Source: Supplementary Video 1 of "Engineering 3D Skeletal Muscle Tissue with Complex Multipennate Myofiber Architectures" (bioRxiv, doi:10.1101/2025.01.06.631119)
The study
The authors 3D print collagen type I scaffolds with filaments laid out like different muscle architectures, cast C2C12 mouse myoblasts in a collagen/Matrigel gel around them, culture them in growth and then differentiation media, and test the structure and function of the engineered tissues.

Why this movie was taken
It is part of the functional tests. One representative tissue of the parallel design (filaments printed along the long axis, which runs vertically here) was cultured for about 14 days, anchored at both ends around PDMS posts. It was loaded with the calcium dye Cal 520 AM (grey, brighter when calcium rises) and filmed from above at 37°C in Tyrode's solution on an epifluorescence stereomicroscope. Parallel platinum electrodes delivered field stimulation at 1, 5, 10 and 20 Hz (10 ms square pulses, 90 V); the printed label gives the frequency. Acquisition was 100 frames per second; playback speed is not stated, frames may be repeated, and no clock is printed. The last frame appears dimmed, possibly by a video fade. Scale bar 1 mm.

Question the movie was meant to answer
How does the calcium signal in the tissue behave during field stimulation at each frequency, and where in the tissue?

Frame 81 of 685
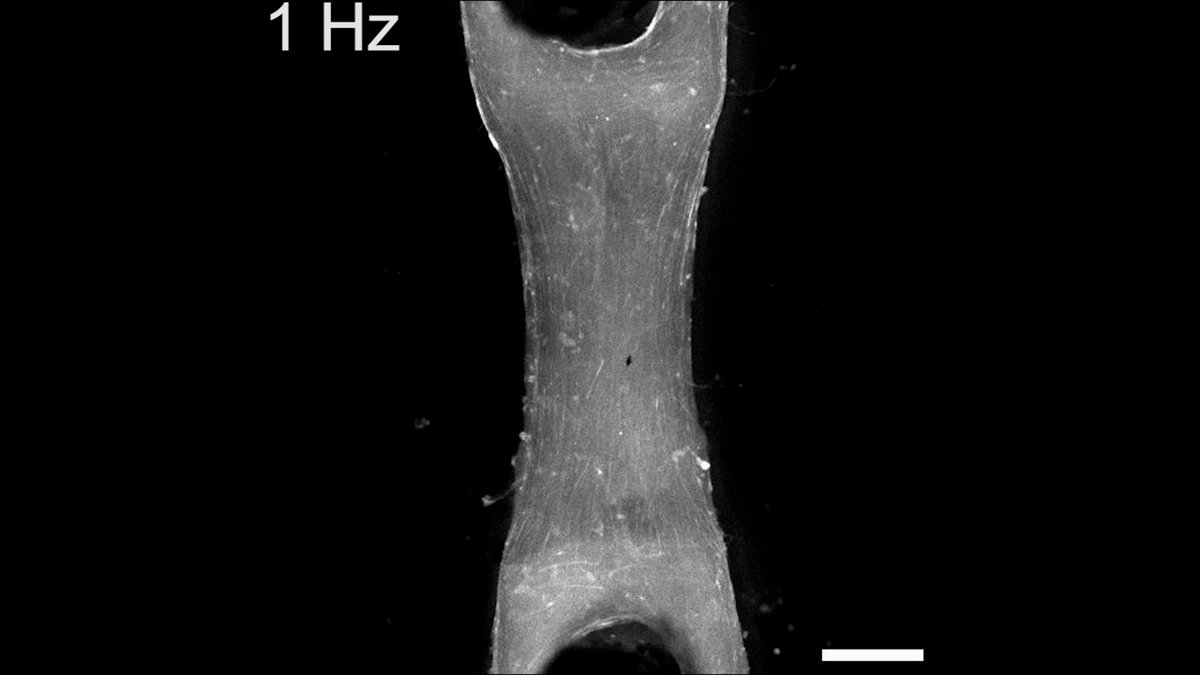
This is an engineered muscle: C2C12 myoblasts in collagen/Matrigel around printed collagen filaments, fused over two weeks into multinucleated myotubes. The cells have pulled the gel into a strap slung between two posts, and its narrow waist probably reflects that compaction against fixed ends. Fine parallel striations run along the shaft and fan out toward the lower post, as expected for myotubes following the filaments and the line of tension; beside that post some strands run crosswise, wrapping the anchor.

In skeletal muscle, a field pulse depolarises the membrane, voltage sensors in the T-tubules open ryanodine receptors, and the sarcoplasmic reticulum releases calcium that binds troponin and permits contraction; SERCA then pumps it back. Cal 520 reports that calcium. At 1 Hz each transient should have time to decay, whereas at 10–20 Hz release may outrun reuptake and the signal may fuse, as in tetanus.

Here, under the 1 Hz label, the shaft has a moderate, fairly even Cal 520 signal with no active region standing out, so the myotubes are probably near resting calcium between pulses, though one frame cannot prove it. The brighter end near the lower post may simply hold more cells or dye, and the few intense spots on the surface are probably rounded or dying cells or debris.

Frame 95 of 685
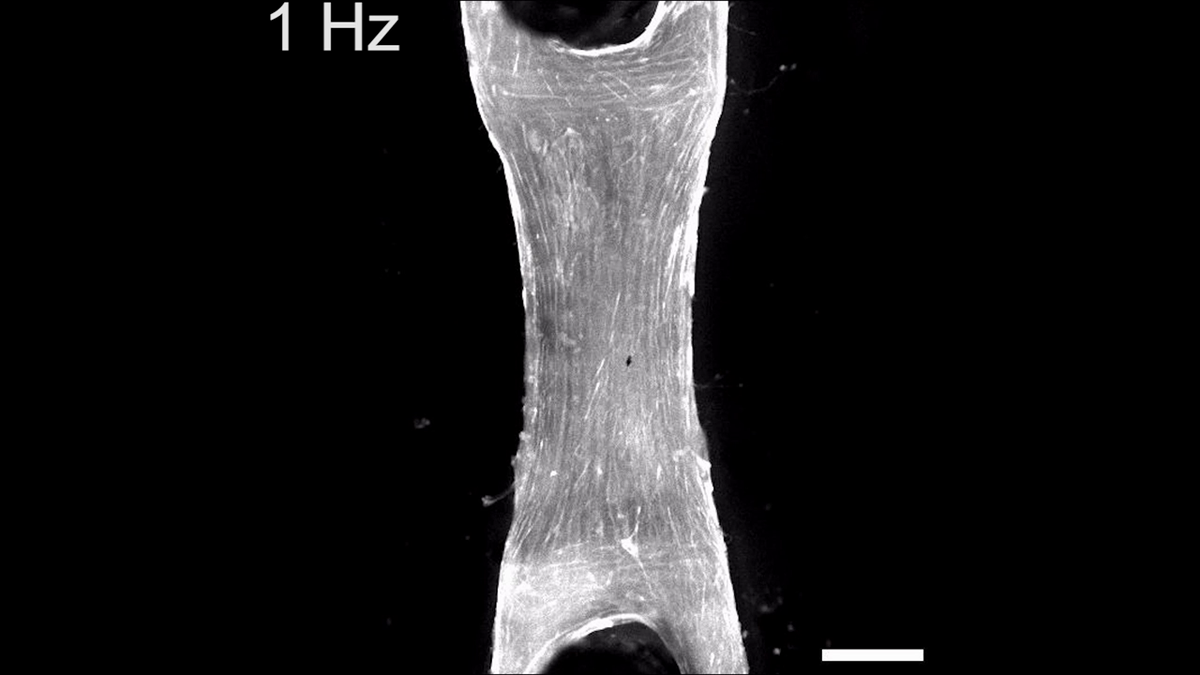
The myotubes have just fired together: within two movie frames at the end of this interval, Cal 520 rises along the whole strap, as expected if one 1 Hz pulse depolarised them all and their sarcoplasmic reticulum released calcium in near synchrony. A field acts on every cell directly, so no spread from a starting point is needed, and none is resolved. The signal is strongest along the margins and around the posts, perhaps because myotubes are denser or better supplied there, though the thick, curved edge could add to it. Crosswise strands by the upper post light up too, so they are excitable myotubes. The outline barely moves, consistent with early or nearly isometric contraction.

Before this, single myotubes and small bundles flared and faded at different times, including a bundle in the upper shaft and a branched cell near the lower post that lit twice. This is probably spontaneous release, so the earlier "resting" tissue was not fully quiet, and the bright spot on its upper margin, which faded, was probably active cells.

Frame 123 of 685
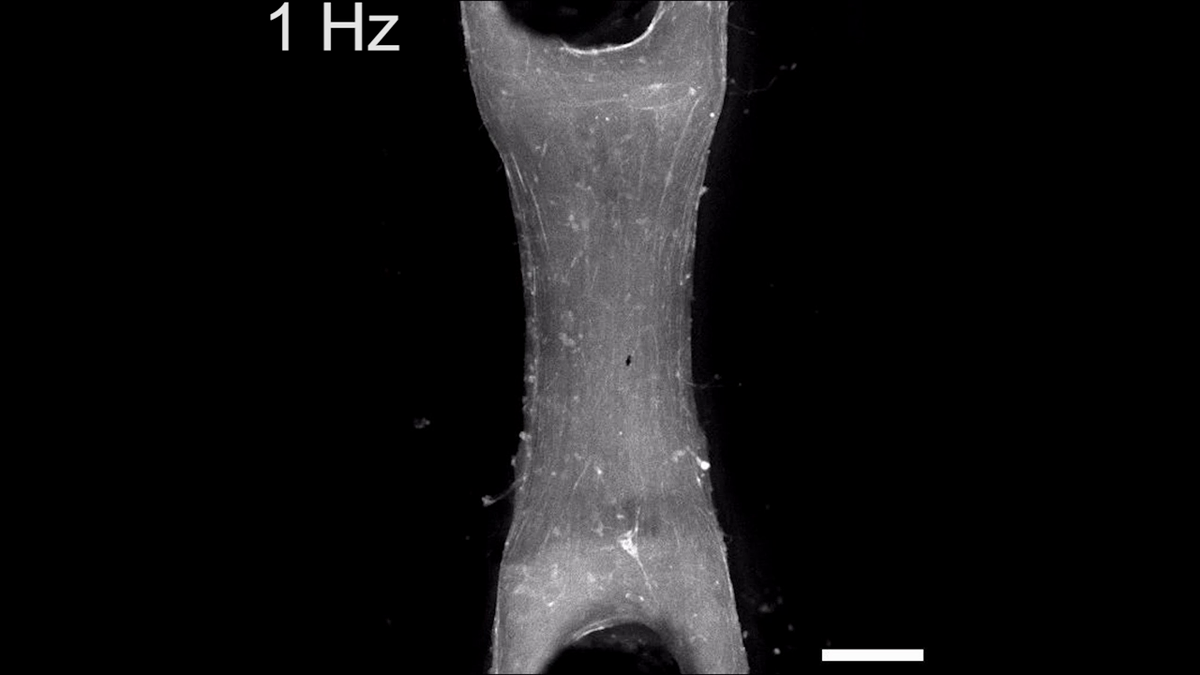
The myotubes have cleared the calcium released by the 1 Hz pulse, and the strap is back near its pre-pulse level. Most of the Cal 520 signal is gone within about five movie frames, and apart from a faint echo about ten frames after the pulse no tissue-wide rise recurs, so release and reuptake are separate events at this rate, as in a twitch. SERCA pumping calcium back into the sarcoplasmic reticulum is the probable main cause, with dye kinetics shaping the decay. Short stretches along both margins stay bright slightly longer, perhaps because their rise was larger.

Individual cells then fire again. The upper-shaft bundle flares about ten frames after the pulse and once more ten frames later; the branched cell near the lower post lights with both flares and is bright again now, while margin myotubes light in turn. Spontaneous transients are known from engineered human muscle (PMC5760720), but the shared delay leaves open that the pulse sets their timing. Landmarks on the margins move outward by just under 10 µm, peaking slightly after calcium and then returning, probably a small twitch that thickens the anchored strap.

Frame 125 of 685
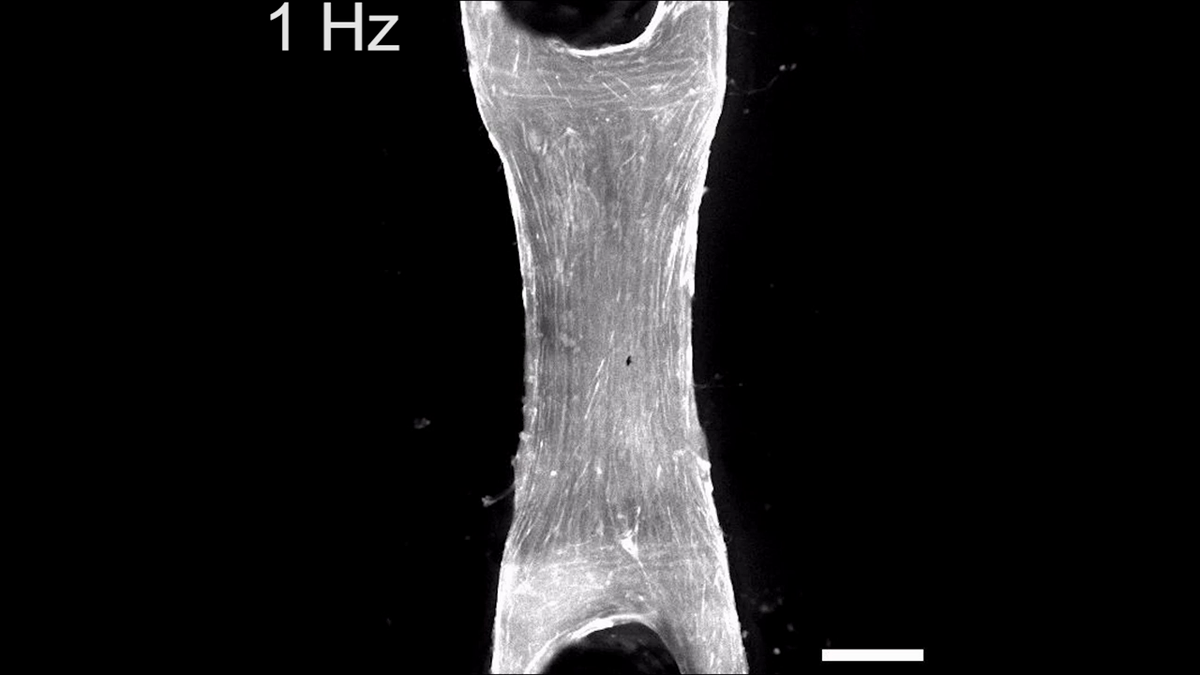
The myotubes fire together again. Within one movie frame Cal 520 jumps along the whole strap, from post to post, and it is still high now. This is the expected response to the next field pulse, with near-synchronous release from the sarcoplasmic reticulum. The two tissue-wide transients are about 30 movie frames apart. If the 1 Hz label holds, each frame is roughly 33 ms of tissue time, so the rise takes about 33 ms or less and most of the earlier decay took under 0.2 s, well within the 1 s period.

The spatial pattern also repeats. Margin bundles respond most strongly, especially along one side of the upper shaft, while the central shaft rises less and the crosswise and oblique myotubes by the upper post join in. The branched cell near the lower post, already bright, does not brighten further, so it probably runs on its own rhythm or had little more calcium to release. Internal landmarks stay put, so no shortening is visible yet.

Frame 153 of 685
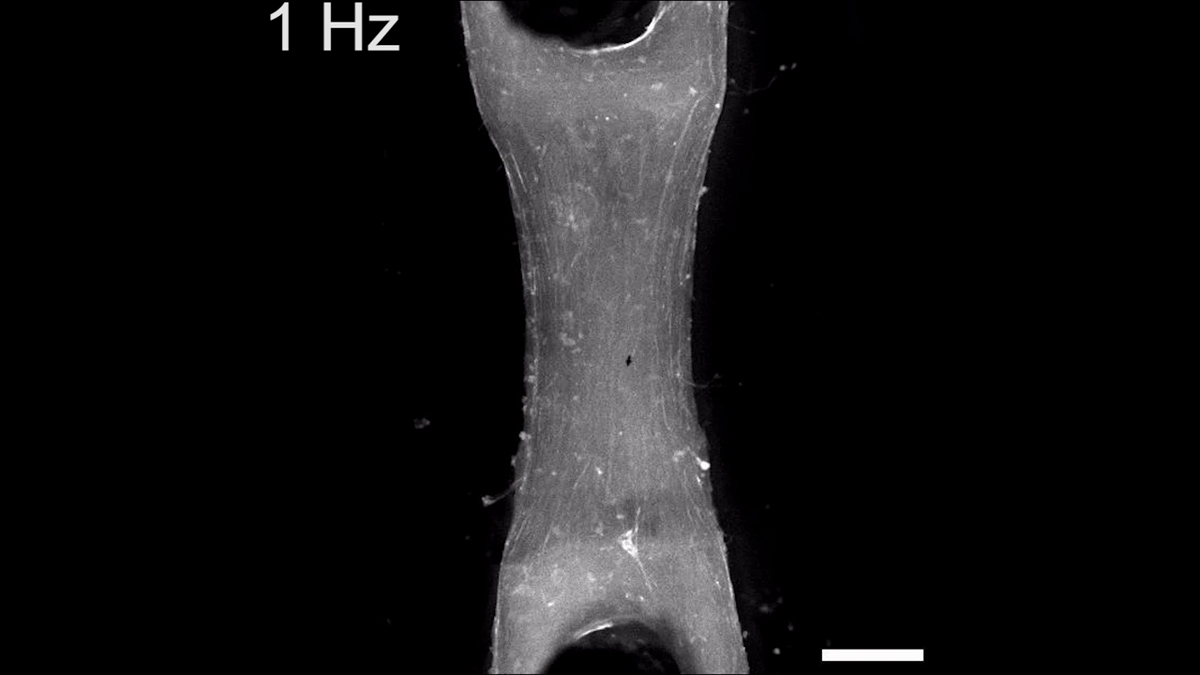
The myotubes have cleared the second pulse's calcium, so the 1 Hz response repeats as a separate twitch-like transient. Cal 520 falls steeply across the strap within five movie frames, about 0.17 s on the earlier estimate. A fainter residue, including the crosswise myotubes by the upper post, then fades more slowly, perhaps because SERCA uptake slows as calcium falls or because the dye lags. The shaft is now near baseline, with no carry-over between pulses.

The upper-shaft bundle rises with the pulse, dims, then flares alone three times, about nine frames after the pulse and every nine or so after that (roughly 3 Hz). After the previous pulse it also restarted at about ten frames, so the pulse may reset a rhythm that the bundle then keeps by itself; two cycles cannot exclude coincidence. Its sarcoplasmic reticulum evidently reloads within 0.3 s. The branched cell near the lower post follows a similar beat, relighting about 11 frames after the pulse and twice more by now, and margin myotubes flare between pulses too. Beyond the small outward twitch of the margins, the anchored strap shows no clear shortening.

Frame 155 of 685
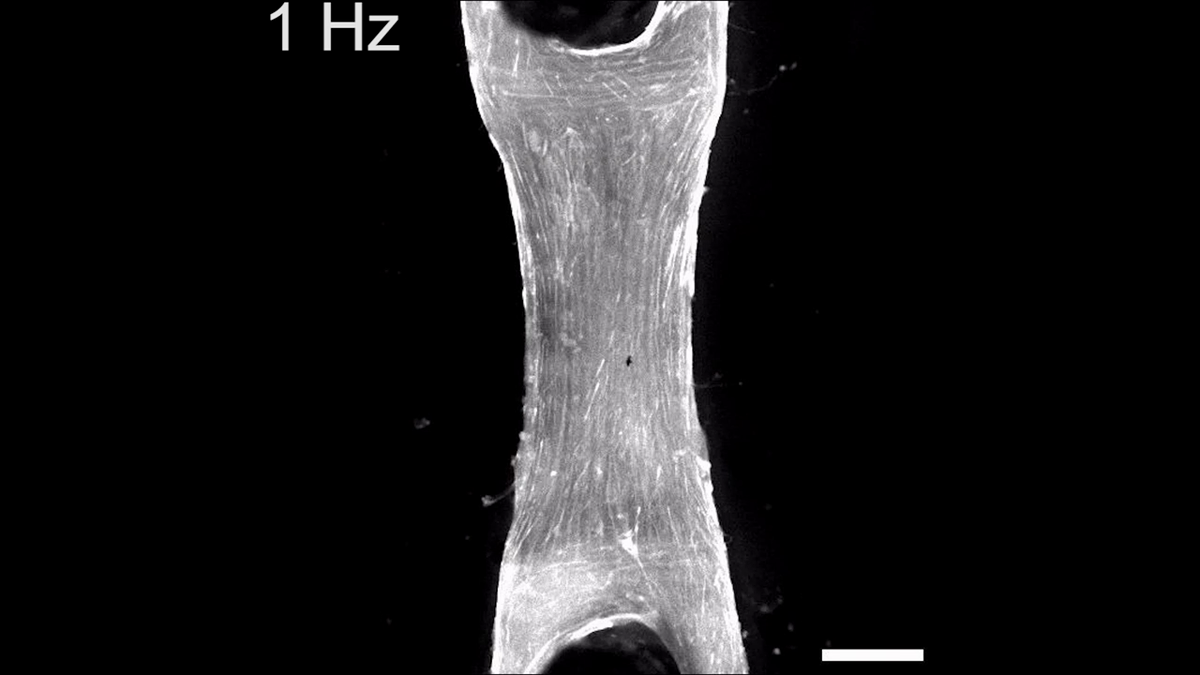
The myotubes fire together for a third time. Within two movie frames Cal 520 rises from near baseline to a high level from post to post, again about 30 frames after the previous jump. Three evenly spaced transients strengthen the case that the 1 Hz pulse paces the tissue, and that the sarcoplasmic reticulum refills enough in between to release again. Clipping at the bright margins prevents a fair comparison of peak size.

Release also shows which cells respond. Fine myotubes stand out from a diffuse background, running lengthwise through the waist and fanning toward both posts, with a few oblique ones in mid-shaft and crosswise ones at both anchors. Alignment with the filaments therefore dominates the shaft but gives way near the posts, and excitability does not depend on orientation. Margin bundles are again brightest. The branched cell near the lower post, already lit, gains nothing obvious, and the strap's outline and landmarks stay put.

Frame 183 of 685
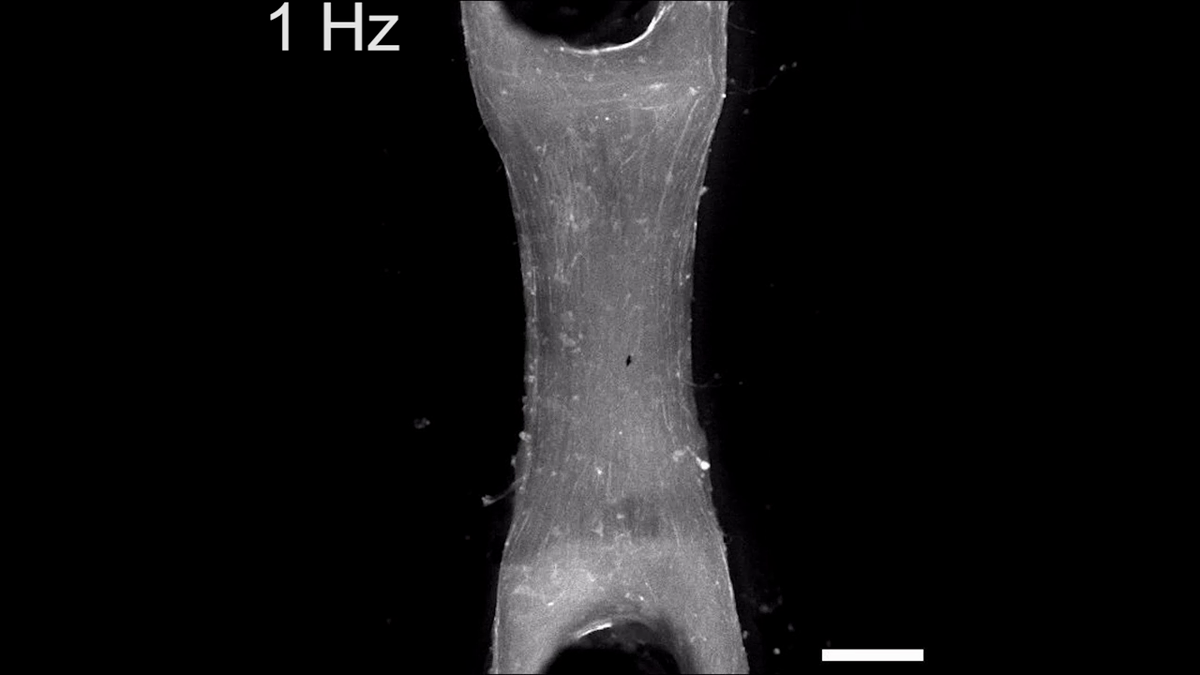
The myotubes clear the third pulse's calcium as they did the first two. Most of the Cal 520 rise is gone within five movie frames, the margins lag briefly, and the shaft then returns to near baseline. Three full recoveries suggest that reuptake keeps pace with release at 1 Hz, with no calcium visibly accumulating.

The upper-shaft bundle repeats its behaviour of the previous cycle: it flares alone about nine frames after the pulse and twice more at intervals of nine or so. Before the pulse it had just flared, and the next flare came about 12 frames later rather than nine, so the pulse probably resets its rhythm by firing it early and leaving it briefly unable to release again. A chance alignment is now less likely. Margin bundles also flare alone, out of phase with it.

The branched cell near the lower post darkens, relights about 11 frames after the pulse, dims, brightens again and is now dark. If the next pulse comes on schedule, it will test whether the field can recruit this cell. Internal landmarks still show no clear shortening.

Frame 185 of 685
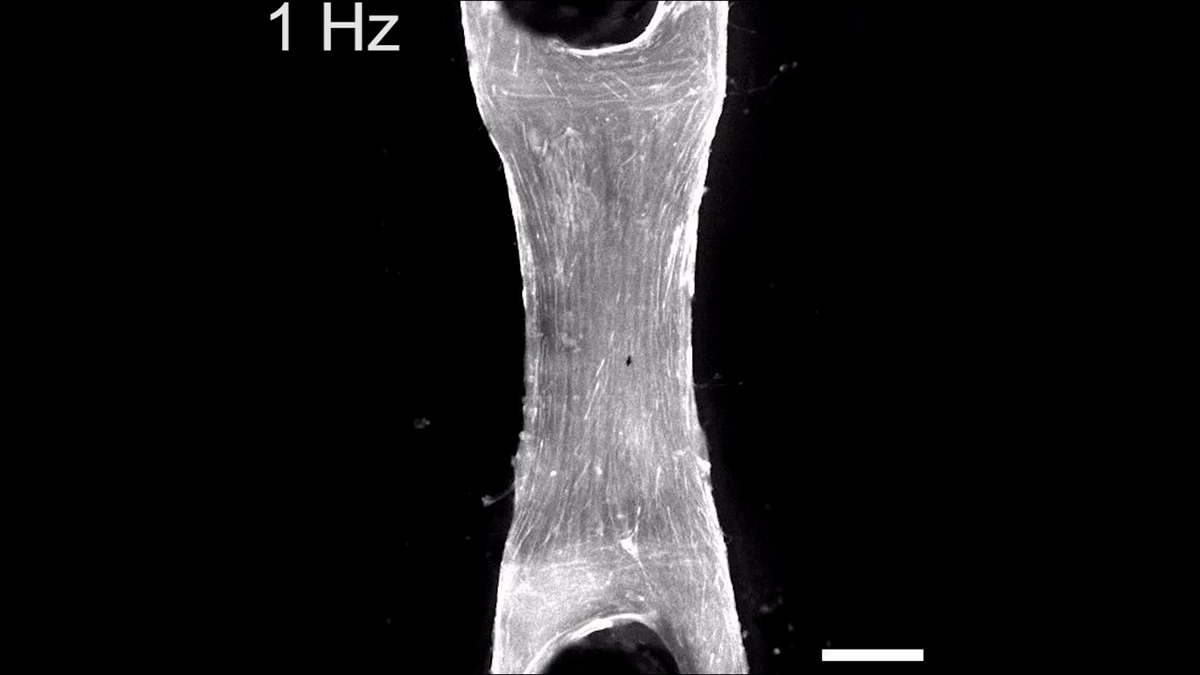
The myotubes fire together for a fourth time, about 30 movie frames after the previous pulse, so the 1 Hz pacing still captures the whole strap. Cal 520 is near baseline, then high from post to post within one frame, and stays high now, which again fits near-synchronous sarcoplasmic reticulum release driven directly by the field.

The branched cell near the lower post gives the informative result. It was dark just before the pulse and now lights with the tissue, processes included, so the field can probably recruit it when its calcium is low. Its earlier lack of response may therefore reflect already raised calcium or a saturated signal. Because it also flares between pulses about every ten frames, and its last such flare was about that long ago, one coincidence is not proof.

The same margin bundles dominate, and the oblique mid-shaft myotubes and crosswise ones by the upper post respond again, so the pattern of responders is stable between pulses. Landmarks in the shaft do not visibly shift, though force would normally lag this early calcium rise.

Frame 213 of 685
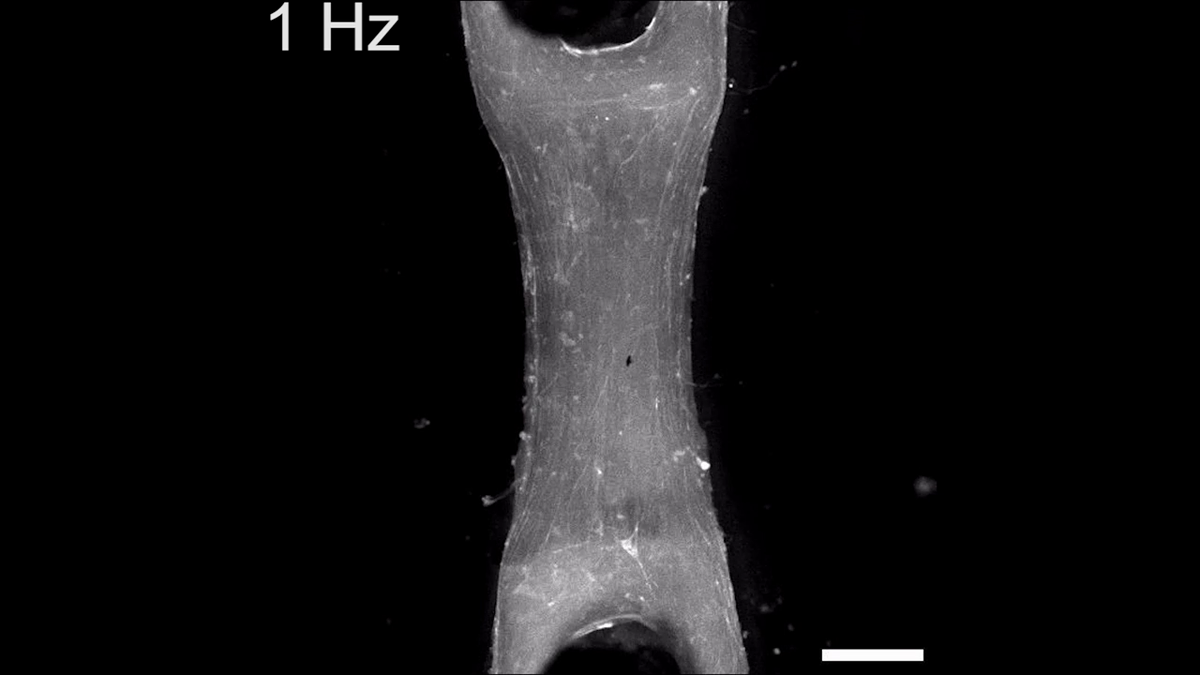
The myotubes clear the fourth pulse's calcium on the same schedule: most of the Cal 520 rise is gone within five movie frames, with margin bundles and oblique or crosswise myotubes near the upper post lingering. The shaft then settles near baseline, so at 1 Hz reuptake still keeps up with release.

The upper-shaft bundle dims by five frames after the pulse, flares alone at about nine, and then twice more at intervals of eight to ten frames. This is the same sequence as after the earlier pulses, so the pulse probably resets a rhythm of about 3 Hz that runs on between pulses. The bundle's parallel strands, spanning more than a millimetre, light together, so they are probably one branched syncytium or electrically coupled myotubes.

The branched cell near the lower post, about four millimetres away, keeps a similar beat: it goes dark, relights about 11 frames after the pulse, flares again ten frames later and is lit now. Two cells so far apart are unlikely to be directly coupled, so a shared reset by the field fits better. Margin myotubes flare separately. The strap's landmarks show no clear shortening.

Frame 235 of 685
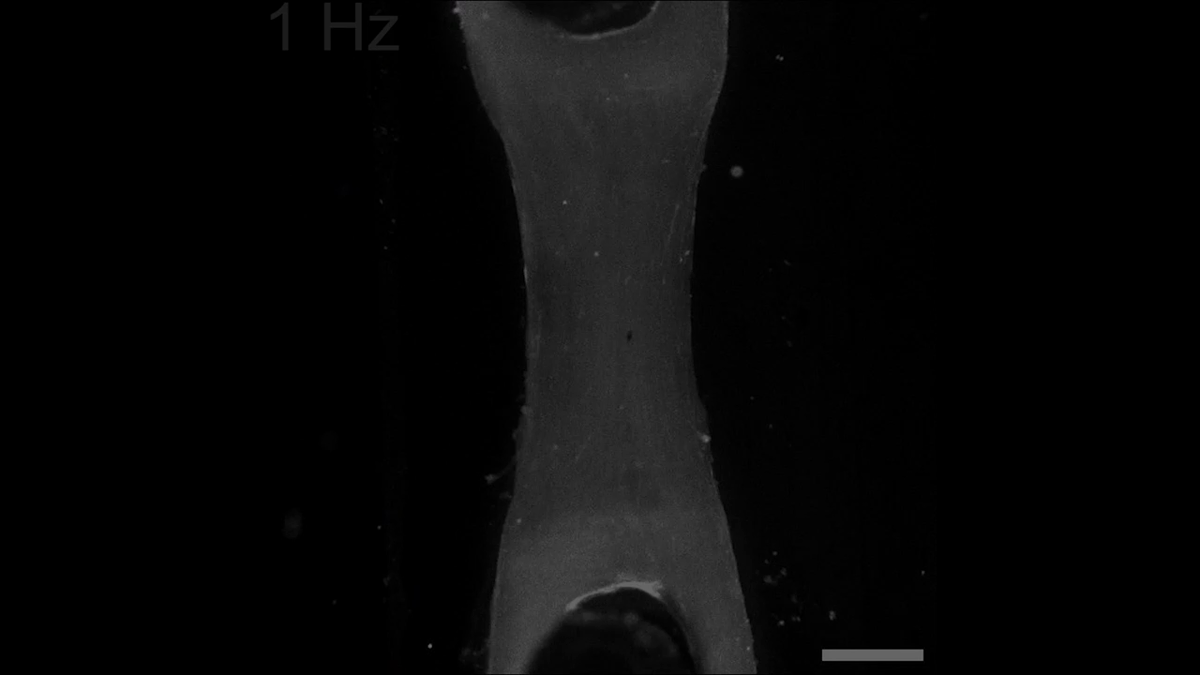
The myotubes fire together a fifth time, 30 movie frames after the last pulse, and Cal 520 is high from post to post. Most of that rise is gone about five to seven frames after the pulse, so release and reuptake still alternate without accumulation.

The upper-shaft bundle flares alone again about ten frames after the pulse and no longer stands out four frames later. A first flare nine to ten frames after the pulse has now followed all five pulses seen, so a link to pacing is well supported. It could be an after-discharge triggered by the pulse or an intrinsic rhythm that the pulse resets. The branched cell near the lower post stays lit with the pulse, dims, relights with the bundle and goes dark, so it shares that timing.

The final dimming is not calcium removal, because the label and scale bar fade too. The strap's landmarks now sit about a quarter of a millimetre away, all shifted together, and fine detail is lost; this is a cut to another recording rather than contraction.

